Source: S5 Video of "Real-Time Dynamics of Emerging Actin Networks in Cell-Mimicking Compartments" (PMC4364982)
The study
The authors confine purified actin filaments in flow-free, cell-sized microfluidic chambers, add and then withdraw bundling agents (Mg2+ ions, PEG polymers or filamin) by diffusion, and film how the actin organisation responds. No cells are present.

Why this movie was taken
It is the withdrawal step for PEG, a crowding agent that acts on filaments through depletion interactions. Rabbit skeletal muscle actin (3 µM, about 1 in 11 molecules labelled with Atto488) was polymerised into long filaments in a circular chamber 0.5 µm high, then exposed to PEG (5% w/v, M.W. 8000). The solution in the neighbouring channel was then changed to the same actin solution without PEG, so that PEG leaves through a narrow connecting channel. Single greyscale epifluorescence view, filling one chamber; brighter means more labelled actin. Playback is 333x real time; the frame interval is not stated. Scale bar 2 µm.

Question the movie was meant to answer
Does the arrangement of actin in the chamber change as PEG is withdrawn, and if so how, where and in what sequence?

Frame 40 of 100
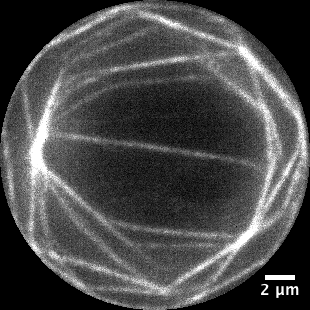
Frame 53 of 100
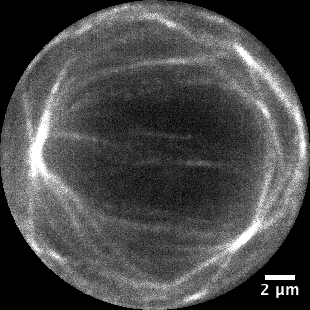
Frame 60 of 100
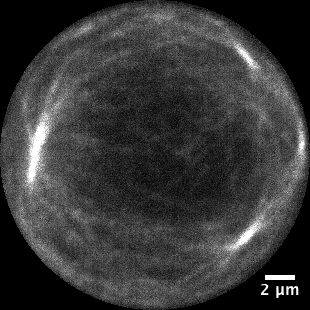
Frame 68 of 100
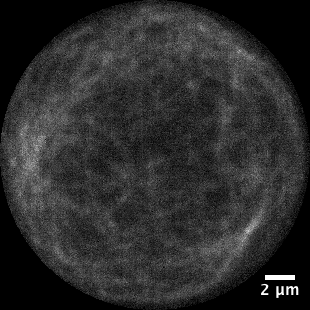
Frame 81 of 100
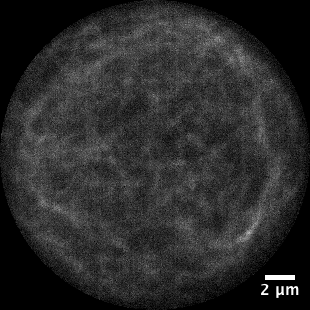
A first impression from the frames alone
Loosening strands pass through a bipolar, meridian-like pattern linking the two dense junctions. Seen: as the straight sides dissolve, the chamber does not go directly to disorder. Around frames 51-57 faint, roughly parallel strands cross the centre. Those above bow toward the upper wall and those below toward the lower wall, and both sets converge toward the left junction and the right/lower-right side. The dense cores that survive longest at left and lower right lie near these two poles. Established: aligned stiff filaments confined in a disc with wall-parallel orientation can adopt a bipolar texture with two defects at or near the boundary. Inference: the half-unbundled actin may briefly be an aligned, nematic-like layer whose two defects coincide with the late cores. The plainer reading is that strands simply inherit the anchor points of the old polygon.

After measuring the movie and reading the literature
Actin bundles loosen through a spindle-like stage
In the one chamber filmed, washing out the crowding agent PEG makes straight actin bundles loosen into curved, roughly parallel strands strung between dense patches on opposite sides before they become a tangle, a stage the source paper already names and plots as a spindle-like intermediate.

Only one PEG network chamber was filmed, so no independent repeat was possible. In that chamber the ordered stage is visible. Between frames 49 and 58 the central bundle frays into several roughly parallel strands, bowing upward above the middle and downward below it. A field with two poles and wall-parallel filaments fits better than concentric rings until about frame 59, and the advantage then fades. Away from the old bundle tracks, central alignment is higher in 8 of 10 of these frames than in any of the first 42, and in 10 of 10 than in any frame after 60.

Several measurements limit that. The bundled network is already two-pole, and off-track alignment starts rising by frames 43-48. The finished network in the assembly movie gives similar off-track values, and a magnesium network reaches one briefly as its bundles bow. Inheritance of the old anchor points therefore contributes and cannot be separated here. Nor are there two matched cores: one patch on the left faces three on the right, of which two last with it to frame 69. The fitted poles lie inside the disc, and the right one is not on the lower-right core. The claim that two boundary defects coincide with two cores is not supported, and a true nematic layer is untested.

The assembly movie, apparently of this chamber, shows dense patches at left and lower right before any straight bundle. The polygon here was thus built on earlier poles, and withdrawal broadly runs back along that path. It is not a literal reversal: the loosening pattern resembles the finished network (0.85) more than the assembly spindle (0.81), and the assembly spindle is only weakly two-pole by the same measure. No polar stage appeared in one magnesium assembly movie, one magnesium disassembly movie or one PEG movie with short filaments. That weakening attraction on shared long filaments causes the stage is the likely reading, not something tested here.

The source paper reports the stage. It names a spindle-like intermediate with two or three poles near the wall, calls PEG de-bundling virtually a reversal, sketches meridian-like filaments, shows the disassembly spindle in Figs 2b-vii and 7b-iv, plots it in Fig 7d, follows poles in Fig 5f (n = 13), and includes it in the kinetic model. The defect description was not found in the parts read, but bipolar textures of confined rods and bipolar F-actin tactoids are in print. This is a correct sighting of a published result.

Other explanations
1. Strands inherit the polygon's anchor points. Not separable in one chamber. FOR: S5 f57 matches the bundled network best; off-track order is also present in the finished S2 network. AGAINST as the whole account: two-pole gap and off-track order rise above f1-42 in most window frames; S2 patches precede the polygon. As sole account 0.3; as contributor 0.9.
2. Equilibrium nematic layer with two defects. FOR: two-pole beats concentric through f59; bipolar textures are known in confined rods. AGAINST: four then three unequal cores, interior best-fit defects, dim centre, no local-order measurement. 0.1.
3. Generic result of any network dissolving in a disc. AGAINST: S4 (1 Mg2+ chamber) has a whole-disc gap of at most 0.02 in the frames sampled and no polar strands; S1 shows a ring-like tangle, gap at most 0.06. FOR: S4 briefly has off-track order 0.34 at f13. 0.05.
4. Noise, focus or compression artefact. AGAINST: noise scores, resolved strands, gradual change. 0.02.

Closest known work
PMC4364982 (opened; source): same stage, sequence and reading; nothing is left as new except describing it by orientation field and counting four, then three, cores in this chamber. PMC6938498 (opened in passages): fd virus in quasi-2D chambers from circular to spindle-shaped, with bipolar wall-parallel director fields, and cites bipolar F-actin tactoids; differs in having no bundling and no withdrawal of a depletant. PMC8341456 and PMC7680900 (not opened, listings only): cation-driven actin-microtubule networks; fascin-actin bundles in vesicles.

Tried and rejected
A two-defect optimiser that stuck at its starting angles was replaced by a grid. Poles at 0.9-0.99R scored below interior ones in f49-58. Timing an exact reversal by matching S5 to S2 frames failed, since the finished network has the same layout. The two-pole score alone is not proof of a spindle: S6's static ring and crossing bundle score 0.74-0.83. Off-track order alone is not specific either (S4 f13, finished S2). Searches found no closer openly licensed paper.

